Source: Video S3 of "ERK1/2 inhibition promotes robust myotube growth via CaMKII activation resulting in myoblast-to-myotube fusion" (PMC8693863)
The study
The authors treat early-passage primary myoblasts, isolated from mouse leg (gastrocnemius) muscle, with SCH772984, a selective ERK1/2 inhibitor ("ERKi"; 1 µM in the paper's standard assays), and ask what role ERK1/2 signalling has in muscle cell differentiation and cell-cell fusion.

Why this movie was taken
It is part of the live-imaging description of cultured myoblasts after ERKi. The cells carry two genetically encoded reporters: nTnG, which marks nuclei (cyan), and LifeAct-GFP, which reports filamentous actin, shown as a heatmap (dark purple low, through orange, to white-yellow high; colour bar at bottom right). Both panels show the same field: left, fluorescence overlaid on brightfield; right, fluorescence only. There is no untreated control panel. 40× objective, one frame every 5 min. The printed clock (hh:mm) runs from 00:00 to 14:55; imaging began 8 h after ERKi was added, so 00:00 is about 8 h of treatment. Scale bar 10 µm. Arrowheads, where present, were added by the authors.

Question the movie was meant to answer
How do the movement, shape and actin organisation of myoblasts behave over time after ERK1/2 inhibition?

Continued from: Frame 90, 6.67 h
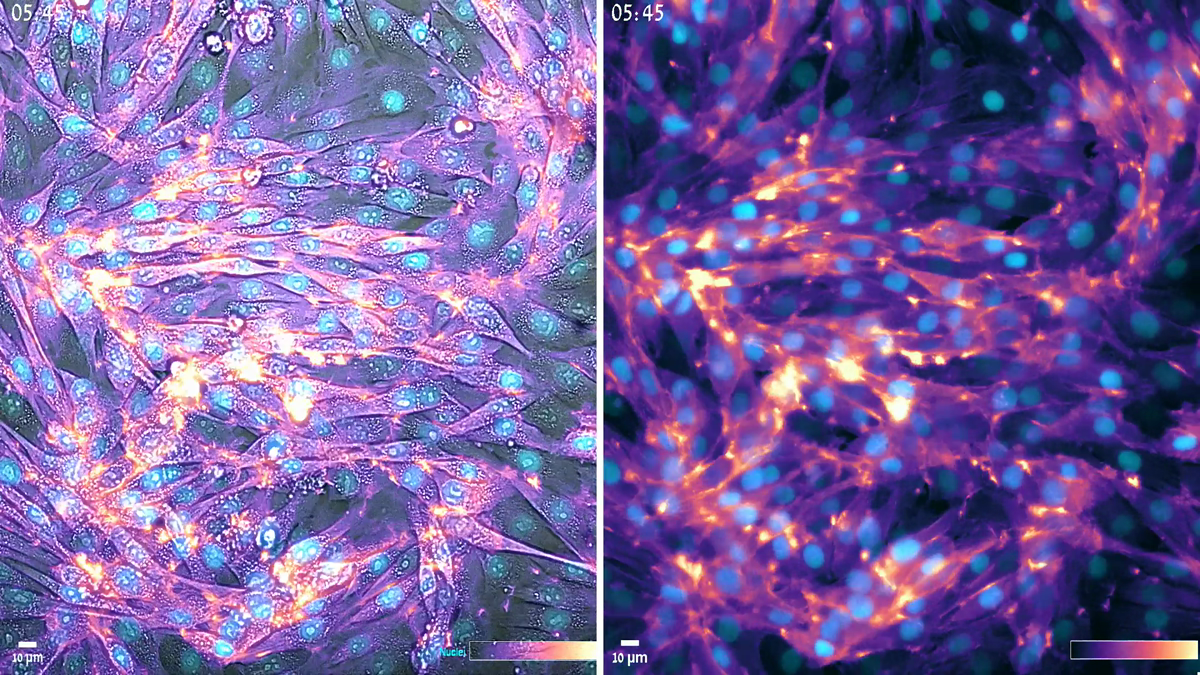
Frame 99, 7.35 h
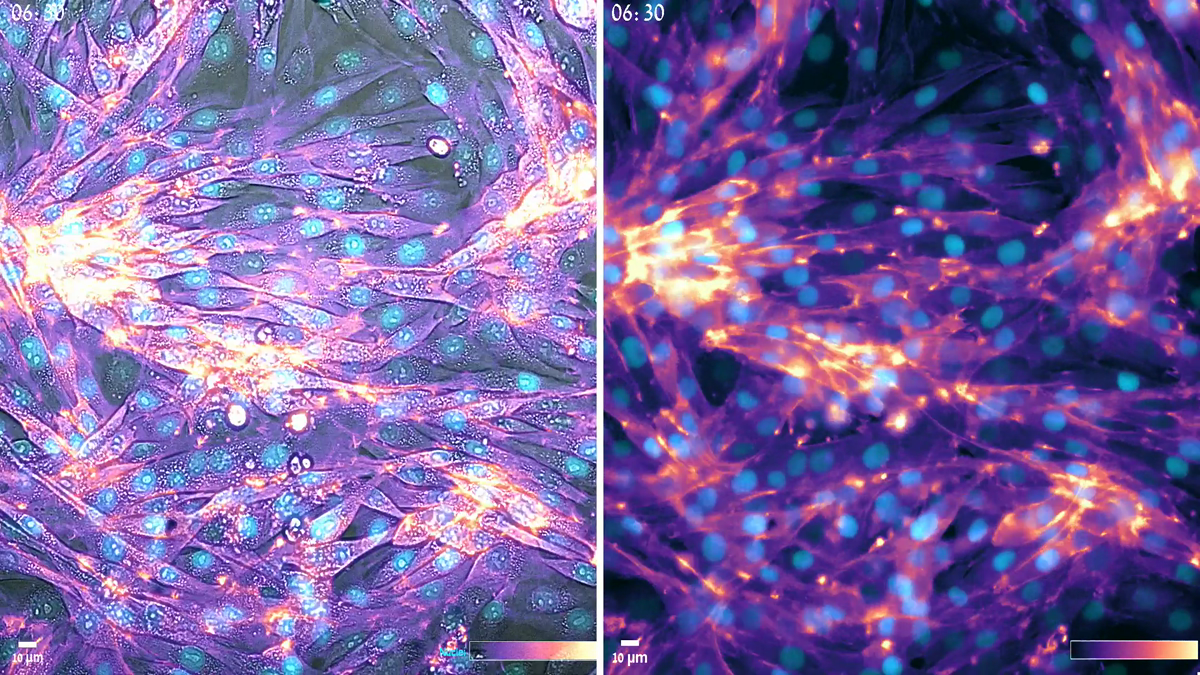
By about 14.5 h of inhibition, the myoblasts are pulling together at a few sites that act as tension hubs, and their parallel files now fan out from a shared node. The compact focus at the left gap was therefore not just a single retracting cell. From about 06:00 it grew into a large bundle of LifeAct-rich cables reaching along many cells and still present at 06:30, unlike the earlier short-lived foci. A second actin-rich band thickened at the right border, while several nuclei between the hubs shifted little. This fits actomyosin tightening across adhesive contacts, although cell crowding and overlap also raise the signal.

The central bodies coalesced by about 06:10, then opened into oblique cables with separate nuclei by 06:30, again favouring reversible contraction. Rounded bodies left below them could be detaching or dying cells. At the lower right, a star-shaped focus broadened into a fan.

The best sign of fusion lies away from these hubs. Below the central group, a low-LifeAct, granular cell held about five nuclei in a row by 06:30, with one apparent brightfield outline around them. It is an early multinucleated candidate, although closely apposed flat cells could look similar.

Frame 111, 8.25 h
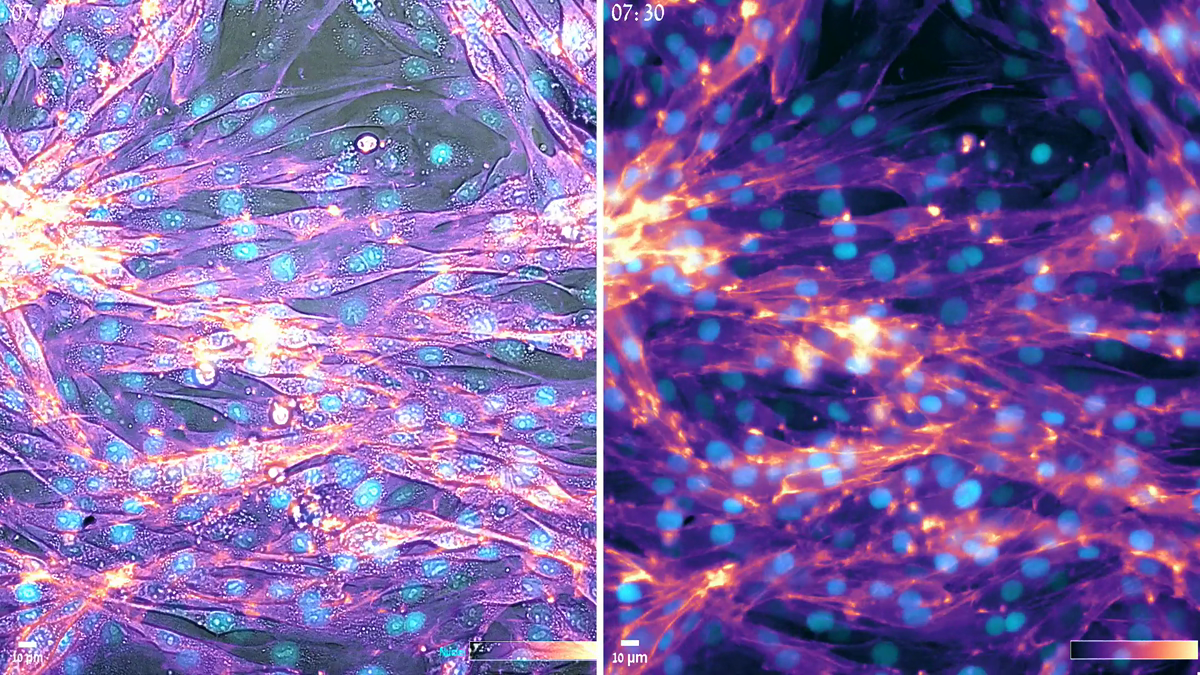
About 15.5 h into inhibition, the myoblasts are straightening into long files across the field, with most tension hubs still temporary. The left hub is the exception. It has lasted about 90 min and shifted toward the border, with cells still converging on it, as expected if adhesive contacts sustain actomyosin pull. The right-border band and the lower-right fan instead faded as their cells stretched out, and the central cables drew back into a compact LifeAct-rich body by 07:20.

The most interesting change is in the low-LifeAct cell below the central group. LifeAct rose first around its left-hand nucleus at about 06:45, beside a LifeAct-rich neighbour, then around the middle nuclei within about 5 min at 06:55, and at the far nucleus by 07:15. Fusion would do this, as LifeAct-GFP passed from the bright cell into shared cytoplasm, and the row stayed brighter through 07:30. However, the rise travelled at only about 2 µm/min, and a LifeAct-rich rear edge then crept along the same row, so a bright cell sliding over it explains at least part of it. By 07:30 this was a long, tapered bundle bordered by cables. I cannot see a membrane opening, nor any clear division.

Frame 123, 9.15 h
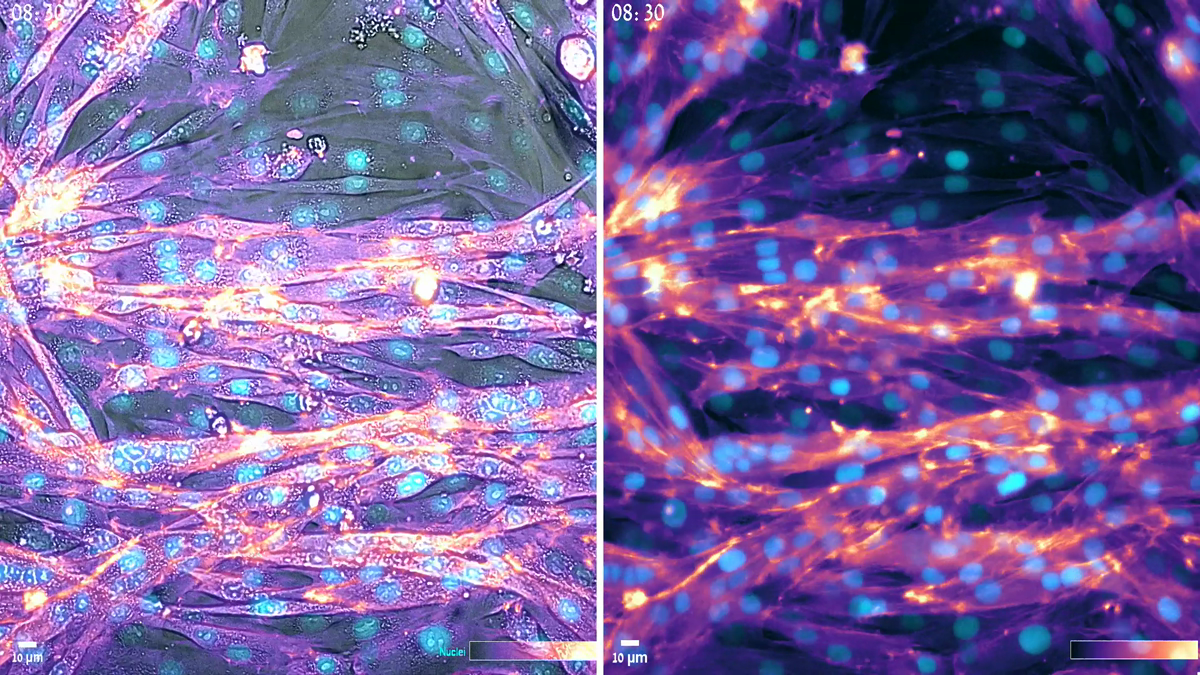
About 16.5 h into inhibition, the myoblasts are consolidating into thick cables that now look like forming myotubes, and fusion has probably begun. The tapered bundle below the central group has persisted for an hour and lengthened across the field, with nuclei packed at its left end by 08:20 inside one apparent outline. Just above its right half, spaced nuclei gathered into a tight cluster by about 07:50 and stayed together. In other work, nuclei converge like this after cells fuse. Toward the right border, a broad, evenly LifeAct-labelled band holds several nuclei with few visible borders between them. Stacked cells remain possible, since no membrane opening is resolved.

The central compact body opened into cables by about 08:00, and the left hub, which I called the lasting exception, shrank and divided by 08:30, probably as tension spread along the files. Flat, low-LifeAct cells above stayed outside the cables. A compact cell present from 07:40 to 08:30 never divided or re-spread, so it is probably hypercontracted or dying.

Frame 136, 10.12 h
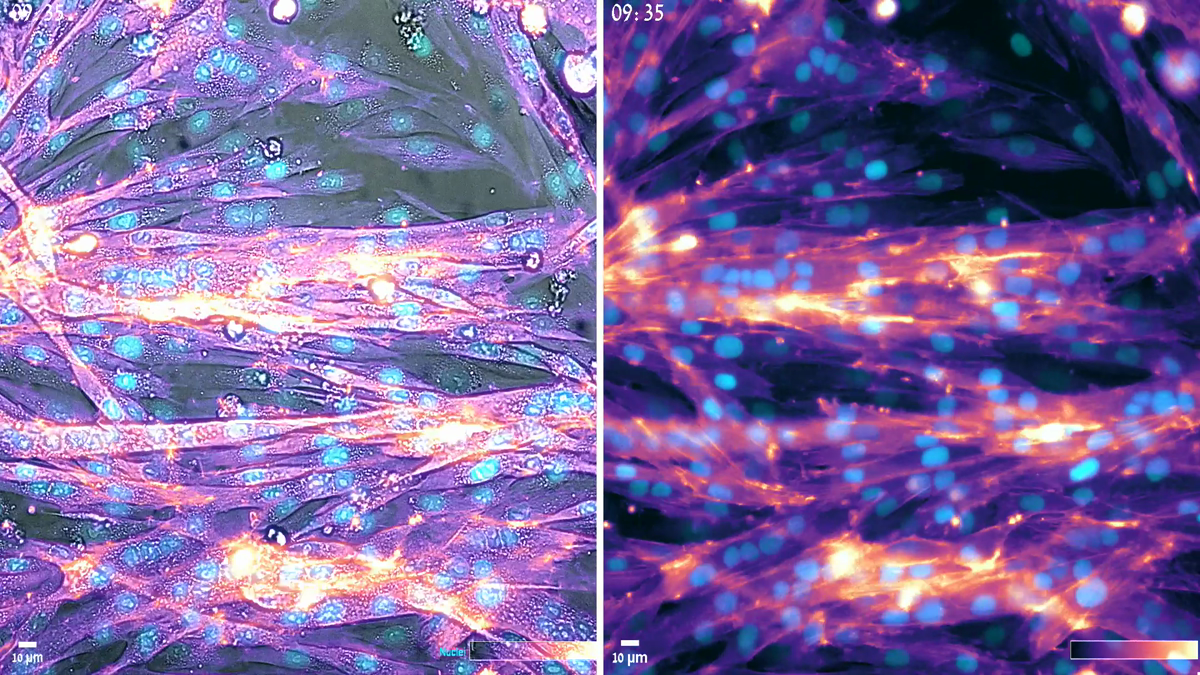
About 17.5 h into inhibition, the myoblasts look increasingly organised into multinucleated myotubes, and the cables are thickening into broad, smooth-sided bands. In the upper band, scattered nuclei drew into a row of about five by 09:00 and held that order to 09:35, with even LifeAct and no clear cell borders between them. In the long bundle below the central group, the nuclei packed at the left end spread out while its outline became straighter and sharper. In other work, microtubule motors move nuclei this way after fusion. Together this strengthens the case for shared cytoplasm, although I still see no membrane opening.

The lower band brightened from about 08:50 and by 09:15 had a compact LifeAct-rich end that persisted, probably through contraction and piled-up cells. Early sarcomeric contraction is unlikely at this speed. The left hub, which I said was dispersing, has re-formed, so it still acts as a shared anchor. Most cells above remain flat and separate, so fusion is uneven, perhaps because those cells are less differentiated or sparser.

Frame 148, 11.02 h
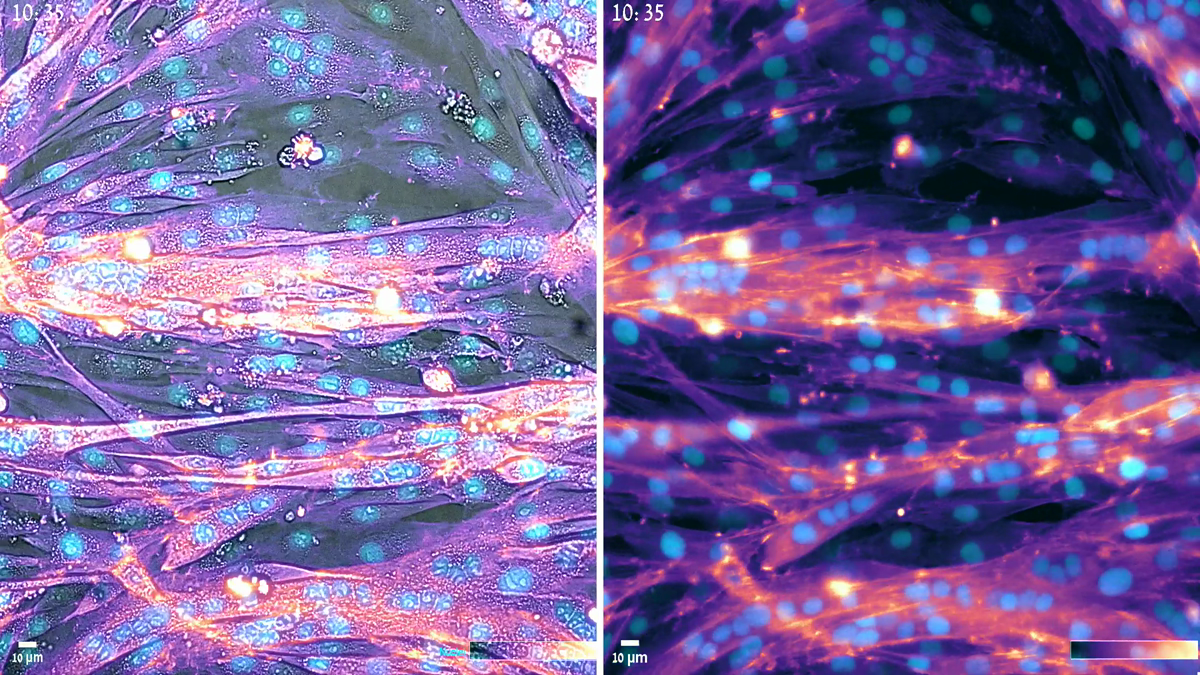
About 18.5 h into inhibition, the myoblasts' multinucleated organisation is clearer, and contractile actin is spreading along whole myotubes. The best example lies just above the lower band, where a tapered cell kept at least four nuclei in single file as a unit. By 10:25–10:35 its blunt end had pulled free of the band, and the nuclei moved with it inside one smooth, moderately LifeAct-labelled outline. Shared movement and retraction strongly favour a common cytoplasm, although the fusion itself was not resolved.

In the upper band, the row of about five nuclei became a packed cluster of roughly ten by 10:35, probably through addition of cells and nuclear centration; stacking could contribute. In the lower band, the LifeAct-rich end shrank from about 10:05 as label evened out beside a long nuclear row, so it was a passing contraction.

I called the flat cells above mostly separate, but about seven nuclei there now form a rosette, so low-LifeAct cells may also be multinucleated.

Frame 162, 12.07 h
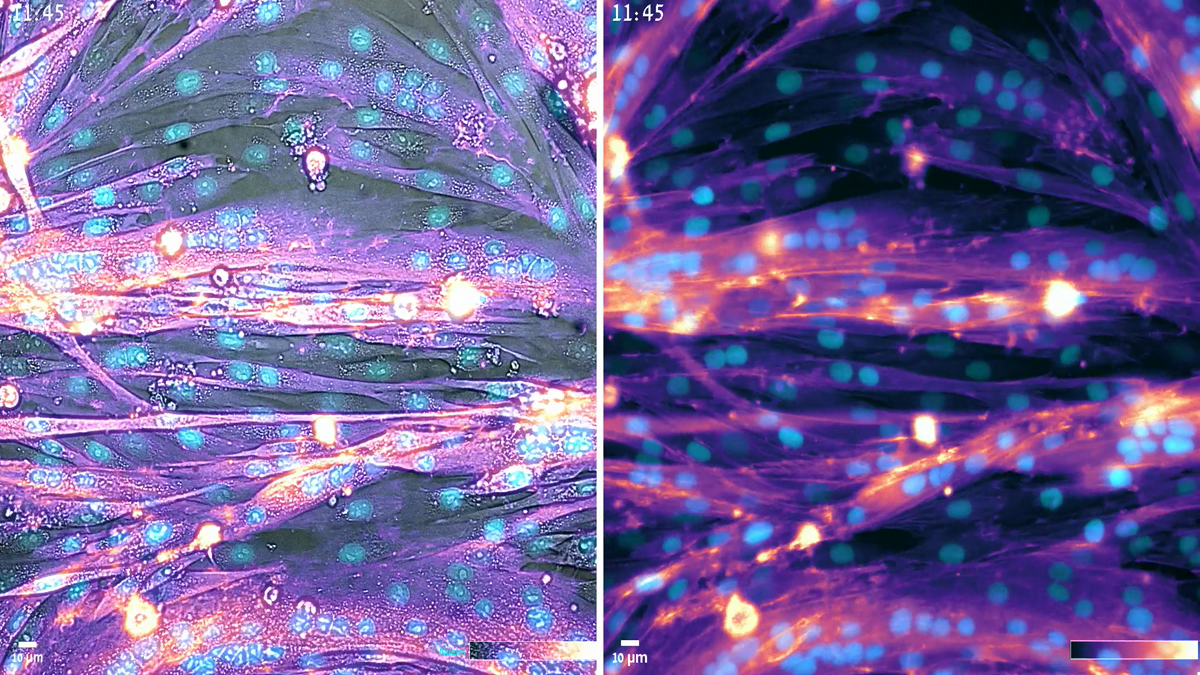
By about 19.75 h of inhibition, the multinucleated cells are behaving as mechanical units, but some cells are also letting go under tension. Just above the lower band, the cell with nuclei in single file was drawn obliquely toward a packed nuclear cluster at the right border, and by 11:35 they formed one LifeAct-rich diagonal bundle. This could be myotube-to-myotube joining, although end-to-end adhesion would look the same. In the flat cells above, the nuclear rosette travelled several nuclear diameters and loosened while its nuclei stayed grouped, strengthening the case that this low-LifeAct cell is multinucleated.

The upper band thinned and opened gaps toward its right end, where a compact body appeared by 10:45 and persisted for an hour. Another formed by 11:00 along a taut process. The branched cell at the lower left rounded up by 11:35 with a cortical LifeAct ring. These are probably retracted, hypercontracted or dying cells; none visibly divided. Membrane opening remains unresolved.

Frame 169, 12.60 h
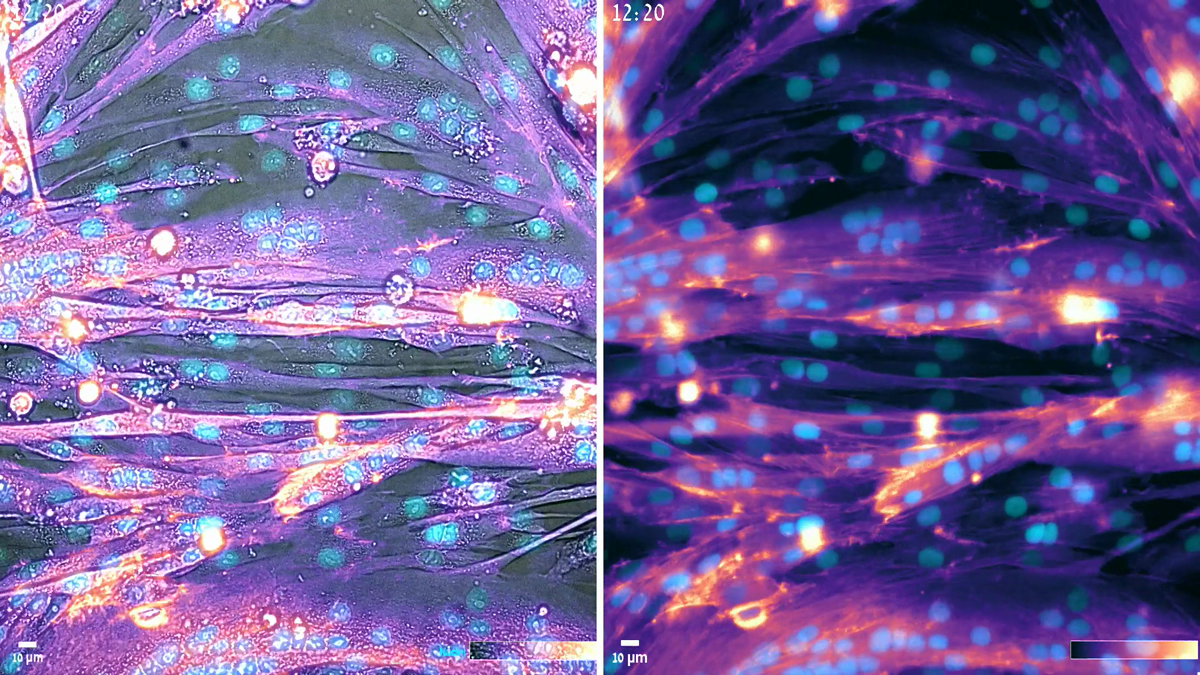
At about 20.3 h of inhibition, the multinucleated cells are shortening by releasing their ends, and actin is concentrating where they let go. The diagonal bundle tapered down to a compact body at 11:45. By 12:10 it had pulled free as a blunt, LifeAct-rich end, then barely moved to 12:20. Its file of nuclei stayed in order inside one outline, again favouring shared cytoplasm. Adhesion failure followed by actomyosin recoil would explain the quick release and plateau.

The packed nuclei at the right border drifted out of view without mixing with this file, so my suggestion of myotube-to-myotube joining gains no support and end-to-end adhesion is as likely. Below the released end, the rounded cell with a cortical ring collapsed to a shallow cup beside ragged LifeAct-rich remnants, probably retracting or dying.

In the upper band, LifeAct faded at the left hub, suggesting relaxed tension. The compact body lengthened, exposing an adjoining nucleus, so it may be a myotube's contracted end. The rosette nuclei moved together. Membrane opening remains unresolved.

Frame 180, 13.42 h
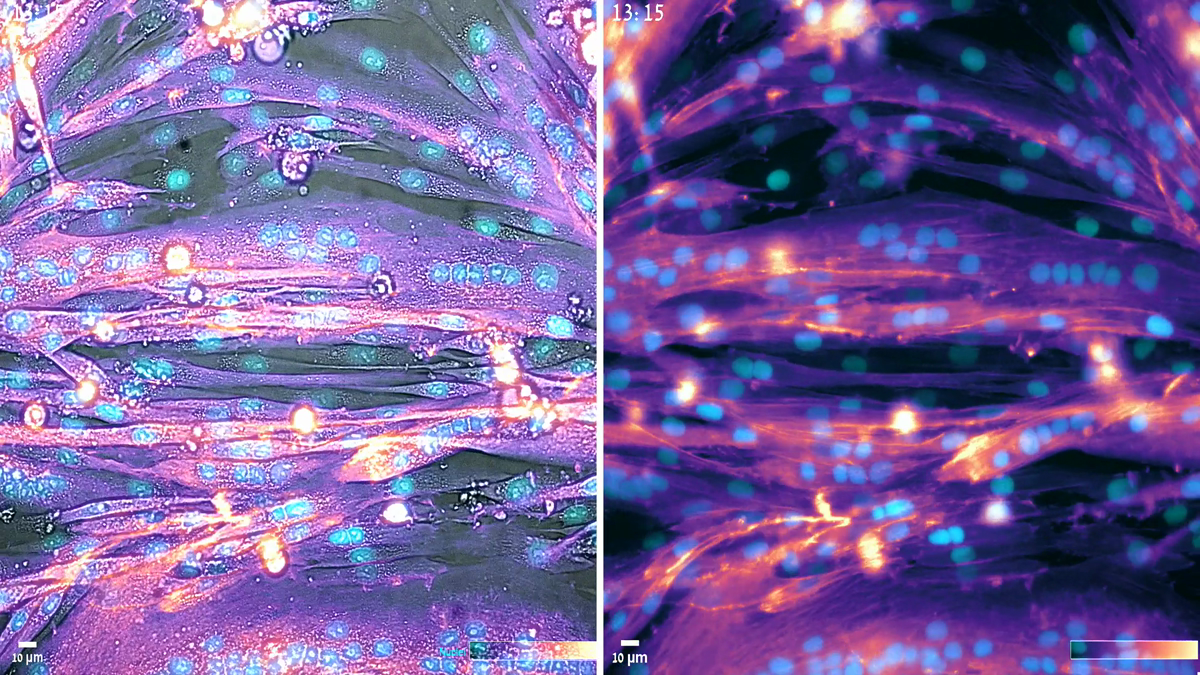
About 21.25 h into inhibition, the multinucleated cells are ordering their nuclei and shortening slowly, while rounded bodies separate from them. In the upper band near the right border, a loose nuclear cluster drew into a single file of about six by 12:50 and kept that order, probably through microtubule-based positioning in shared cytoplasm. The released diagonal myotube resumed creeping inward, moving its blunt end roughly three nuclear diameters while its nuclei packed closer. This suggests slow actomyosin shortening after the earlier quick recoil.

The compact body in the band below parted from its neighbouring nucleus, became lobed by 13:05 and lay across the gap by 13:15, leaving a continuous band behind. I had suggested it was a myotube's contracted end; a hypercontracted or dying cell being shed fits better. Another rounded cell appeared below the diagonal myotube by 12:50 without dividing. The ragged remnants at lower left became long LifeAct cables, so surviving cells there are re-tensioning. I see no resolved membrane opening.

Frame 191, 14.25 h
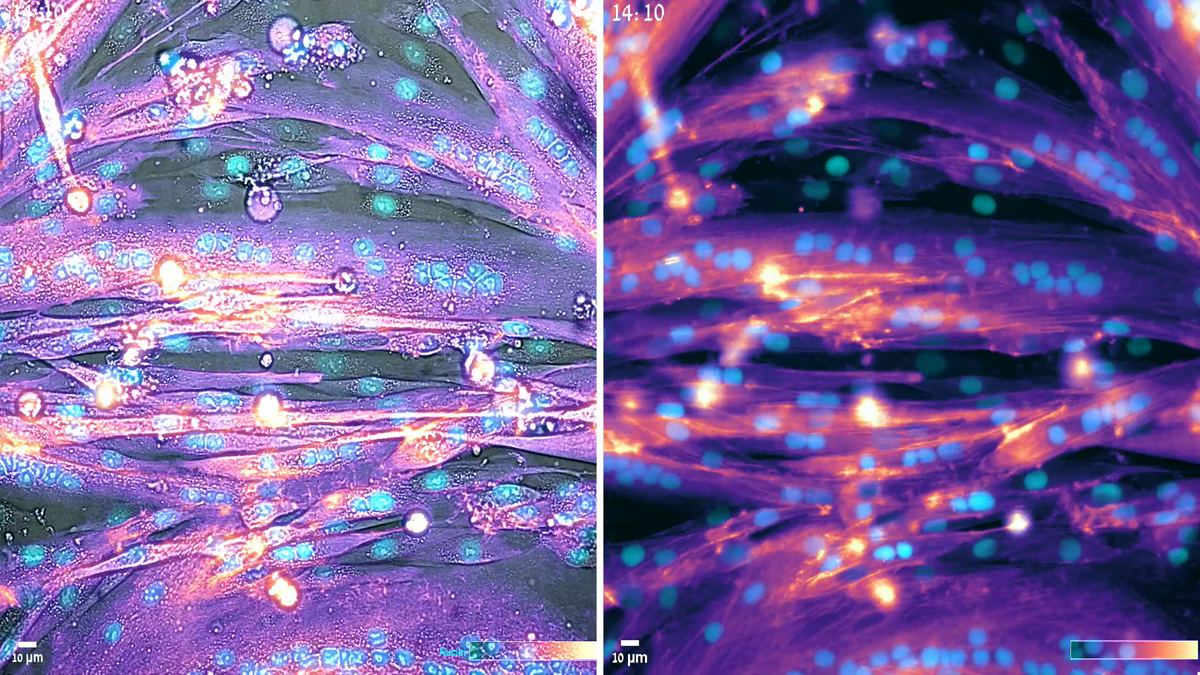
About 22.2 h into inhibition, the myotubes are still rearranging their nuclei and rebalancing tension. In the upper band, the packed nuclei near the middle spread into a loose row by 13:50, while the file of six toward the right border bunched into a staggered double row by 14:10. The ordered file I described was therefore temporary. Both groups drifted the same way, away from the right border, but unevenly: leading nuclei of the middle group pulled ahead by about 35 µm, whereas in the file the rear nucleus closed up by about 30 µm on leaders that moved only about 10 µm. Such differences suit nuclear transport along microtubules in shared cytoplasm, but stacked cells sliding past each other would also do it.

Between this band and the next, oblique LifeAct cables built up from about 13:40 and bridged part of the gap, beside a ragged, LifeAct-rich lower edge. The neighbours may be spreading over or adhering to each other; fusion is not resolved.

The released diagonal myotube crept inward by another two or three nuclear diameters, its nuclei moving with it, which supports sustained contraction. At the upper left, a spread cell end rounded up by 13:35 but stayed tethered to its taut process. The lower-left cables weakened, so their re-tensioning was brief.

